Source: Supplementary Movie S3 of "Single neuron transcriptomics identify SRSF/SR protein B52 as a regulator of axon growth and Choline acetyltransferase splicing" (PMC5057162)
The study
The authors compare the transcripts of two sibling interneurons taken from living Drosophila embryos, pick out the RNA splicing factor B52, and test what it does in the nervous system, including in the movements made before larval hatching.

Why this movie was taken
It shows one late embryo with B52 function reduced in the nervous system (UAS-BBS/+; elav-GAL4/+). elav-GAL4 drives, in neurons and neuroblasts, an RNA aptamer (BBS) whose many B52 binding sites bind B52 and antagonise it. A separate movie shows the elav-GAL4 control. Single panel, transmitted light, no fluorescent marker; the embryo lies under oil on a glue-coated coverslip, at 100x magnification and 20 °C. Recording began after the tracheal tubes had filled with air. One image was taken every 5 s for 2 h; the file has fewer distinct frames than that, so its frame interval is uncertain. No clock or scale bar is visible in the first and last frames; the authors may have added arrows in others.

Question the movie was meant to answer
What movements does this embryo make during the recording, how long and how frequent are they, and where in the body do they occur?

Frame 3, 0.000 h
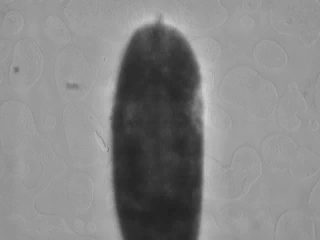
This is a late Drosophila embryo, a nearly complete larva packed inside its vitelline membrane, with segmental body-wall muscles driven by motor neurons and patterned by interneurons in the ventral nerve cord. In wild-type embryos, work elsewhere shows that movement begins as muscle-generated twitches, becomes nerve-driven as circuits mature, and progresses from uncoordinated bursts through partial waves to complete peristaltic waves (PMC3631234), in bursts separated by rests (PMC11175612). Air filling of the tracheae comes late in this sequence, so the recording should sample a motor network close to its hatching-ready state.

Here elav-GAL4 expresses the BBS aptamer in neurons and neuroblasts, where it binds B52 and should disturb splicing of its target RNAs. Muscle is not the intended target, so altered movement would point to the nervous system, although one embryo cannot establish that without the control.

The recording opens in the middle of a movement. The body wall at the front of the trunk is drawn inward on one flank only, leaving a pale notch where fluid between wall and membrane lets light through, while the opposite flank is smooth. This is probably a one-sided muscle contraction. The small pointed projection at the visible pole is probably the micropyle, marking the head end; the other pole lies outside the field, and dense gut and yolk block most light.

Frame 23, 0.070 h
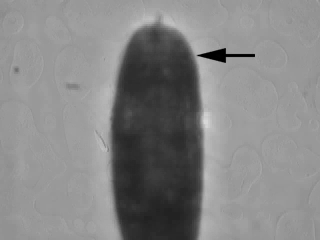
The embryo relaxes from its one-sided contraction, rests, then sends a peristaltic wave from the rear of the trunk toward the head. The notch on the anterior flank closes within about 13 s as tissue refills the membrane, which fits muscle relaxation. Apart from one small internal shift, the body then stays still for nearly three minutes.

At 0.053 h the tissue inside the trunk moves while the outline stays smooth. About 25 s later the body wall leaves the membrane on both posterior flanks, more widely on the side that contracted at the start. By 0.063 h those gaps have closed and a matched pair has opened at one level in mid-trunk. Now the mid-trunk is smooth again and a small gap lies farther forward on one flank, in the anterior trunk. The contraction thus passes from tail to head in about 40 s, with left and right sides engaged together through mid-trunk, as expected when motor neurons in successive segments fire in turn.

The head outline has not changed, so the wave is not seen to finish. The arrow has just appeared at one shoulder, where no contraction is visible yet. Neurons with reduced B52 function can evidently still drive a bilateral forward wave as well as a one-sided contraction.

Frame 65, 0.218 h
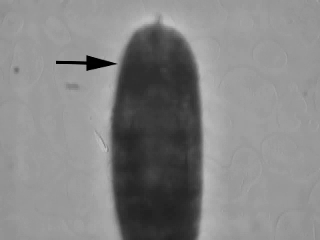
The embryo makes a second, shorter forward sequence, rests for more than four minutes, then turns its head before falling quiet again. At 0.081 h the body wall leaves the membrane on both flanks near the tail end of the field. About 13 s later both gaps have closed and a single one has opened in mid-trunk, on one flank only; by the next frame it has gone and nothing follows in the anterior trunk. Segmental motor neurons have probably started another wave that either dies out in mid-trunk or finishes too fast to be caught.

After the rest, at 0.162 h, the head tip becomes lopsided: the shoulder at the arrow flattens, pale gaps open on the other side of the micropyle, and the tissue pattern shifts through the trunk. The arrow-side shoulder stays slightly paler as the head refills about 25 s later. This is probably a one-sided contraction of head and anterior muscles, and the movement the authors flagged.

The last three minutes are still. In wild-type embryos, bursts of activity alternate with inactivity (PMC11175612), so pauses alone are not evidence of a B52 defect. The arrow has just switched to the opposite shoulder, where nothing has moved yet.

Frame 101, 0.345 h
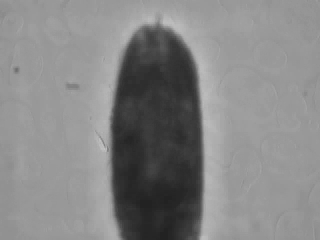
The embryo twitches repeatedly at the shoulders while the trunk stays nearly still, then starts a larger movement. At 0.225 h the body wall at the arrow is pulled sharply inward, with only a shallow step on the other shoulder, and it is almost smooth again about 13 s later. At 0.239 h both shoulders draw in, this time with the deeper gap opposite the arrow, and that too is gone by the next frame. At 0.310 h both shoulders flatten once more for a single frame. Such fast reversal fits muscle contraction and relaxation better than slow gut or yolk displacement.

Between these twitches the body rests for up to about four minutes. The stronger side changes from one twitch to the next, so motor neurons of the two sides are probably recruited unequally, unlike the matched gaps of a peristaltic wave.

Now the head has pale gaps beside the micropyle and a lopsided tip, the internal pattern has shifted through mid-body, and the wall near the tail end of the field is pale. The head is probably turning or retracting while the trunk begins to contract, which could be the start of a wave. The shoulder at the arrow is probably what the authors flagged as a twitch.

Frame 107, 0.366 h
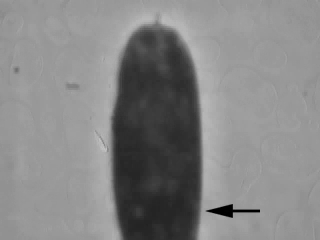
The embryo is in a sustained bout of movement that lasts most of this minute and involves both trunk and head. The body wall first draws away from the membrane on the flank opposite the arrow, near the tail end of the field. About 13 s later pale areas lie farther forward on that flank, then a small notch appears mid-body while both sides of the head pull in, leaving a shallow step on the anterior flank.

This tail-to-head order suggests a forward peristaltic wave, in which motor neurons in successive segments fire in turn, and gives a possible direction that the previous frame could not. Separate local contractions remain possible, because the samples are sparse and the head was already moving before the rear gap appeared.

A dark mass now lies beside the micropyle, probably repositioned mouthparts or pharynx. Near-identical final frames may mean a pause or repeated images. The arrow marks the posterior flank, where no clear indentation has formed. Reduced B52 function evidently has not abolished multi-region movement.

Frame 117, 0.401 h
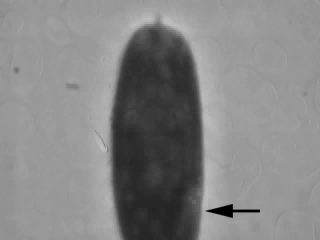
The embryo pauses briefly, swings its head from side to side, then contracts the posterior flank. Within about 25 s the mid-body notch has smoothed out, and the body changes little for the next 15 s. The head then moves again: the anterior wall opposite the arrow draws in as the dark mass beside the micropyle shifts toward the arrow side. About 12 s later the mass has swung back and the arrow-side shoulder is flattened instead. That reversal suggests that head muscles on the two sides act in alternation, and it supports identifying the mass as mouthparts or pharynx.

By now the head is rounded again, and a pale gap has opened at the arrow, where the posterior body wall has probably pulled away from the membrane. The arrow evidently anticipated this contraction. The head-to-tail order could fit a backward wave, but no contraction is seen travelling through mid-body, so separate head and trunk movements are equally plausible. Neurons with reduced B52 function can probably still drive one-sided and alternating movements.

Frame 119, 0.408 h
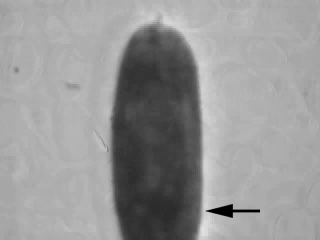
The embryo relaxes its posterior contraction, and its outline settles within about 25 s. The pale gap beside the arrow closes in the first 13 s as the posterior wall refills the membrane, which again fits a short cycle of muscle contraction and relaxation on one side of the body.

Across from it, at the front of the trunk, the wall may be drawn in slightly in the middle of this interval, and it is smooth again by the next frame. That frame coincides with an abrupt brightening of the whole image and is poorly resolved, so I cannot tell a small contraction from an image fault. The posterior contraction therefore has no certain successor, and neither a forward nor a backward wave is supported here.

A paler strip now runs along the arrow-side trunk. It appeared together with the brightening, while the tissue beside it kept its place, so it is probably a lighting effect and not a roll of the body. Despite reduced B52 function, posterior motor neurons can evidently still produce a brief one-sided contraction.

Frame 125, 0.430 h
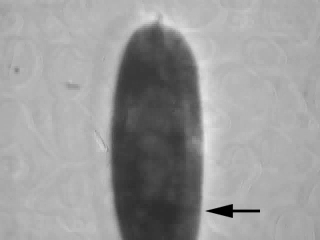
The embryo now produces another forward peristaltic wave, starting on one side. The arrow-side posterior wall first draws away from the membrane, opening a wide pale gap that lasts about 25 s, then shrinks toward the tail and largely closes. Next, smaller gaps appear farther forward on both flanks at about the same body level. By now one remains on the arrow side, farther forward still, while the opposite flank has smoothed and the central tissue pattern has shifted.

This tail-to-head sequence suggests that motor neurons in successive segments are firing in turn, with left and right sides engaged together in mid-trunk, as interneurons coordinating a wave would produce. The match is imperfect: the first gap was one-sided and retreated tailward, so it may have been a separate twitch of the posterior flank, which the arrow marks, before the wave. The head outline stays steady, so the wave is not seen to finish. Reduced B52 function probably still permits intersegmental coordination, but left and right are less evenly matched here than in the first wave at 0.060-0.070 h.

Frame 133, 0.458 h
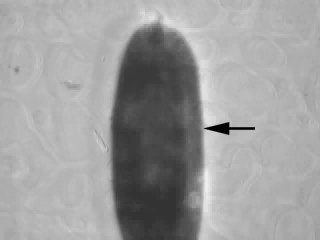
The embryo carries the candidate forward wave into the front of the trunk, rests briefly, then starts another contraction near the tail end of the field. The pale gap on the arrow-side flank moves from mid-trunk toward the head within about 13 s. This strengthens the case for segmental motor neurons firing in tail-to-head order, although the opposite flank shows no matching notch now.

The gap then lingers at that level, fading over about 25 s, and is gone 13 s later without the head outline changing. The wave therefore either stops in the anterior trunk or ends with head movements too small or fast to see here.

After roughly 35 s with smooth flanks, a new gap opens on the posterior arrow-side wall within about 13 s. The arrow had already moved to mid-trunk, perhaps anticipating movement there. The motor network can apparently restart at the rear soon after one sequence ends, but whether this becomes a second wave is not yet visible.

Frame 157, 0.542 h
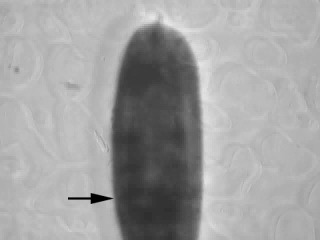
The embryo carries the new posterior contraction forward to the head in about 50 s, then gradually settles into rest. The gap on the arrow-side posterior wall closes as a deep one opens at the arrow in mid-trunk; about 25 s later this is gone and a gap lies farther forward on the opposite flank. The head then blunts, pale patches open around it, and the dark mouthpart mark beside the micropyle is lost for about 25 s, so the head has probably been pulled back. It has refilled by 0.479 h.

The tail-to-head order fits a forward wave driven by successive segmental motor neurons, but it is lopsided: posterior and mid-trunk gaps open on one flank only, and the side changes near the head. The mid-trunk contraction at the arrow may be a one-sided twitch in its own right, which is probably why the authors flagged it.

Smaller movements follow. Both shoulders draw in at 0.500 h, and the posterior flank opposite the arrow pales faintly at about 0.52 h. The last minute is still. The motor network thus winds down through weak, scattered output. The arrow has just moved to the opposite posterior flank, where no contraction is visible yet.

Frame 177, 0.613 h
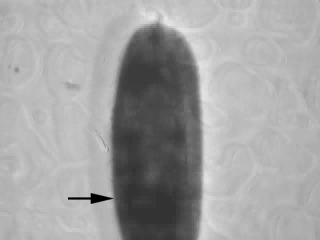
The embryo interrupts its rest with a small contraction of the posterior flank, at the level the arrow had marked in advance, and a fainter one soon after. About 80 s in, the body wall at the arrow turns paler just inside the membrane, strongest for about 25 s, as if the wall had drawn inward, and it is nearly smooth again about 13 s later. That fits a brief muscle contraction better than slow gut movement. The opposite flank and the head outline do not change with it, so this is probably a local, one-sided twitch.

About 40 s after that, the wall pales faintly on both flanks closer to the tail, for a single frame. Motor neurons of both sides may have started a posterior contraction there, but no gap appears farther forward, so any wave has failed or passed too fast to be caught.

The flanks then stay smooth for more than a minute and a half, with a small pale spot in the anterior tissue that suggests slight internal resettling. The quiet phase is evidently not silent: the motor network probably still produces isolated, weak output between larger bouts.

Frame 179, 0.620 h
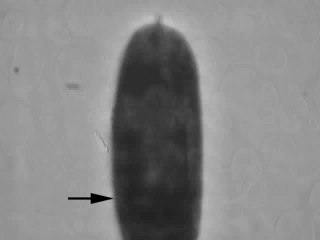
The embryo stays at rest for these 25 s. Both flanks remain smooth against the membrane, the head outline holds its shape, and the internal dark and pale patches, including the small anterior spot left after the last contractions, keep their positions. The weak posterior contractions have therefore not been followed by a wave or a larger bout, which favours local events that ended on their own, with the motor network still in its quiet phase.

The embryo looks darker only because the illumination dropped, since the surrounding oil dims at the same time. The pale strip along the flank opposite the arrow fades with it while the tissue around it stays put, so it was a lighting effect.

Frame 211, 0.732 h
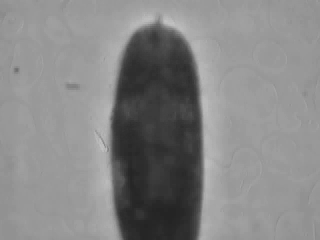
The embryo leaves its quiet phase through the head, with two brief movements before a stronger trunk contraction. A little over two minutes after the last note, pale gaps flank the dark mouthpart region while the trunk tissue shifts slightly, and these are largely reversed within about 13 s. At 0.694 h both shoulders draw in at about the same level, and the head is smooth again one frame later. The similar indentation on the two sides suggests that muscles of both flanks acted together, as in a small head retraction.

After a further two minutes of rest, the body wall has pulled away from the membrane over a long stretch of mid-to-posterior trunk, on one flank. The central tissue pattern is rearranged and small pale patches appear on the opposite side, so several segments are probably contracting together, more strongly on one side.

The head-to-tail order does not establish a backward wave, because the embryo returned nearly to its resting form and stayed there between events. Separate movements, with a new bout now starting at the rear, are more likely. Despite reduced B52 function, the motor network can still restart after a pause.

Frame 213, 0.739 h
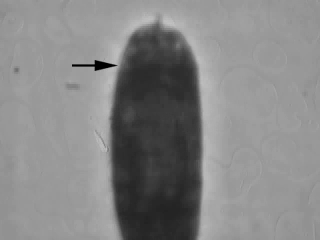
The embryo now carries a contraction from the rear of the trunk to the head in about 25 s, a clear forward wave. The long gap on the arrow-side posterior flank closes within about 13 s as the body wall refills the membrane, while the anterior trunk wall draws in on both flanks, more clearly on the opposite one. About 12 s later that flank has largely filled out again and the head tissue has become pale on both sides, in front of a dark transverse edge at the arrow's level. The head is probably pulled back, with fluid-filled gaps opening around it, and the mouthpart mark beside the micropyle is no longer distinct.

Like the sequence at 0.458-0.475 h, and unlike the earlier waves that faded in the trunk, this one reaches the head, as if motor neurons in successive segments fired in turn. Both also start on one flank and involve the other farther forward. The continuous tail-to-head order shows that the trunk contraction is probably part of a wave, although a separate head retraction remains possible. Reduced B52 function probably still permits a wave along the visible body.

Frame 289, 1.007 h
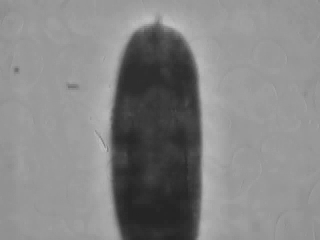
The embryo ends its bout, makes one sharp twitch at a shoulder, and enters the longest quiet phase so far. Within about 40 s of the last note the head tissue has filled out again and the dark mouthpart mark is back beside the micropyle, which supports reversible head retraction at the end of the wave.

After more than two minutes of rest, at 0.789 h, the body wall at the arrow is pulled inward while the other shoulder and the trunk hold their shape; it is smooth again in the next frame. This is the flank and level of the stronger twitch at 0.225 h, so motor neurons of that side have probably fired alone for a moment.

For the remaining 13 minutes the flanks stay smooth, apart from a brief internal shift at about 0.89 h and a slight change at the head tip at about 0.93 h. The motor network has probably fallen back into low output between bouts, as wild-type embryos also do, with an isolated one-sided discharge at the start of the pause.

A thin dark lengthwise line along one flank of the trunk may be an air-filled tracheal trunk.

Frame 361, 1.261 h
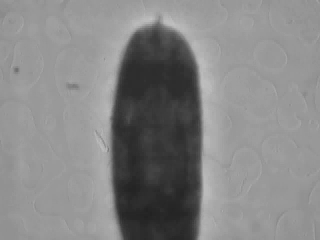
The embryo ends its long quiet phase with a dense bout of about eight minutes, in which head swings alternate with posterior contractions and give way to clear peristaltic waves. It first stays still for nearly seven minutes, so the pause since the shoulder twitch lasted about 20 minutes. An arrow marks one flank for part of that time, but the wall there does not visibly move.

From 1.120 h the head flattens first on one side and then the other as head muscles act in turn. Between swings the wall leaves the membrane near the tail end at 1.137, 1.155 and 1.173 h, most clearly on both flanks at 1.155 h. The clearest wave runs from 1.222 to 1.239 h: matched gaps open in the posterior trunk, then mid-trunk, then the front of the trunk, about 13 s apart, before a last one lingers on one anterior flank. A similar wave passed a minute earlier. Left and right segmental motor neurons are evidently firing together, in tail-to-head order.

At 1.257 h the anterior wall on that same flank is pulled in deeply, alone, as in the first frame, and is smooth now. Despite reduced B52 function, coordinated waves and one-sided contractions occur within the same bout.

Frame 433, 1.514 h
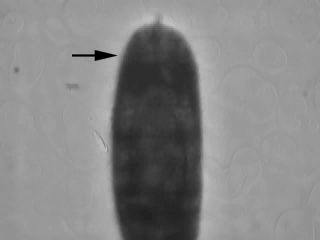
The embryo rests between several brief movements, one of which starts at the tail and stops in mid-trunk. The head narrows on one side for a single frame at 1.292 h and becomes lopsided at 1.363 h, with the trunk pattern displaced both times, and each time it has nearly recovered about 13 s later. These are probably head turns or short retractions.

At 1.380 h the shoulders move again. The wall then leaves the membrane on both flanks at the tail end of the field, with pale patches paired across the anterior trunk. About 25 s later a large gap lies in mid-trunk, on one flank only, and lasts about 25 s before closing with nothing farther forward. This fits a forward wave that began on both sides, continued on one and died out, although separate contractions are possible.

The arrow then appears at one shoulder. At 1.472 h the body wall there is pulled deeply inward for one frame, with hardly any change opposite or in the trunk, and it draws in slightly again at about 1.505 h. This shoulder also twitched at 0.225 and 0.789 h, so the motor neurons of that side are probably recruited repeatedly. Neurons with reduced B52 function evidently drive both spreading and local, one-sided output.

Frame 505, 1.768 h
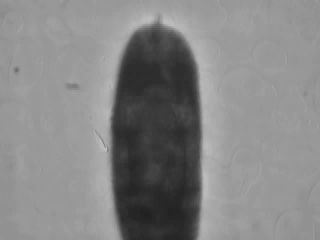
The embryo makes three brief contractions of the anterior body within about four minutes, then falls quiet again. After nearly four minutes with little movement, at 1.577 h, the wall draws in on both anterior flanks at once while the trunk tissue shifts, and it is smooth again by the next frame, so left and right muscles probably contracted together. At 1.599 h one shoulder pulls in and leaves a pale gap inside the membrane for about 40 s, while the other shoulder barely changes. The same shoulder twitches again, for a single frame, at 1.648 h, with only a small step opposite.

This is the shoulder that contracted alone at 1.472 h, so motor neurons on that side were probably recruited again, for a head turn or a local contraction. No gap precedes these twitches farther back in the trunk, so they are unlikely to be the front ends of waves.

For the next seven minutes the flanks stay smooth and the tissue keeps almost its earlier arrangement, with no sign of hatching. The arrow had already gone before these contractions, so its absence does not mean stillness.

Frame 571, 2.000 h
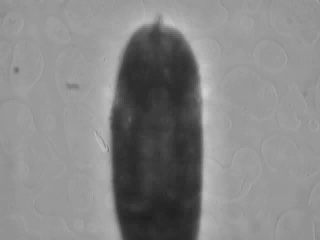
The embryo makes one more one-sided twitch, rests, then begins a bout that lasts about nine minutes and is still running when the recording stops, without hatching. At 1.778 h, about 40 s after the last note, the anterior wall is pulled in on one flank for about 40 s, with the gap sliding toward the head; the other flank stays smooth. Nearly four minutes of rest follow.

From 1.849 h the trunk tissue is rearranged again and again. A gap passes forward along one flank at 1.863-1.866 h, and then the head swings strongly, one shoulder flattening steeply while the mouthparts shift away from it. By 1.919 h the other shoulder is the flattened one. This fits head muscles on the two sides acting in alternation, as at 0.401 h. Posterior contractions recur between these swings.

The final wave is the clearest of this bout. The posterior wall draws in on one flank at 1.986 h, then mainly on the other slightly farther forward, then on both in mid-trunk, and now on both at the front of the trunk. Segmental motor neurons are firing in tail-to-head order, uneven between sides at the rear and matched toward the head. Despite reduced B52 function, one-sided twitches, head swings and forward waves all persist to the end.

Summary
Segmental motor neurons, coordinated by ventral nerve cord interneurons, drive the body-wall muscles of this late embryo inside its vitelline membrane. Where muscle contracts, the wall leaves the membrane and a pale gap opens; on relaxation, the tissue refills it. The embryo alternates quiet phases with bouts. A one-sided contraction opens the recording (0.000 h), and two forward waves follow (0.060-0.070 and 0.081-0.085 h). Shoulder and head twitches come at 0.162, 0.225, 0.239 and 0.310 h. A bout from 0.342 to about 0.53 h combines head swings, posterior contractions and forward waves (0.412-0.440 and 0.458-0.475 h). A one-sided posterior twitch (0.570 h) breaks the next rest, and another wave reaches the head at 0.729-0.746 h. After a lone shoulder twitch (0.789 h) the embryo is almost still for about 20 minutes, then moves almost continuously from 1.120 to 1.257 h. Briefer movements lead to a last bout from 1.849 h to the end. The embryo does not hatch.

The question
The movie answers most of it. The embryo makes two kinds of movement: forward waves that pass from the posterior trunk through mid-trunk to the anterior trunk or head, best seen at 0.060-0.070, 1.222-1.239 and 1.986-2.000 h; and brief twitches, one-sided or uneven, at the shoulders (0.225, 0.789, 1.472, 1.599, 1.648 and 1.778 h), the front of the trunk (0.000 and 1.257 h) and the posterior flank (0.570 h). Head swings and bilateral shoulder contractions also occur. Most twitches last one to three frames, about 13-40 s if the file spans 2 h evenly, and waves take about 25-50 s. The frame interval is uncertain: at 5 s per frame these would be about 5-15 s and 10-20 s. The three long bouts last about 8-11 minutes, separated by pauses of up to about 20 minutes that contain isolated twitches. The posterior pole is out of view.

The authors' legend calls the arrowed events unilateral twitches and reports only longer bilateral contractions, moving in peristaltic waves, in the control. In the control movie the clearest gaps open on both flanks together, which agrees, but only every second control frame was examined and short twitches could be missed. The comparison supports less even left-right output when B52 is reduced in neurons, in one embryo of each genotype.

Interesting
First, twitches return to one shoulder at 0.225, 0.789, 1.472, 1.599 and 1.648 h, mostly outside the bouts and without a trunk contraction before them. Motor neurons of one side may fire without their partners, perhaps because neurons that couple left and right are miswired or weakly excited. I am confident of the recurrence, not of the cause. Calcium imaging of left and right motor neurons in both genotypes would test it.

Second, the waves differ in reach and symmetry. Some are matched on both flanks (1.222 h), some start or continue on one flank (0.458, 0.729 h), and two seem to stop in mid-trunk (0.085 and 1.398 h). Propagation may be unreliable, or the rest may have passed between frames. Wild-type waves begin slow and uncoordinated and later speed up (PMC3631234), so immaturity is an alternative. I have moderate confidence; imaging at several frames per second would decide.

Third, the control embryo pushes out of its membrane before its recording ends, at roughly 1.75 h, whereas this one does not. Reduced B52 function may delay hatching, or this embryo may simply have been younger or damaged. I have low confidence from one pair; hatching times of many staged siblings would test it.

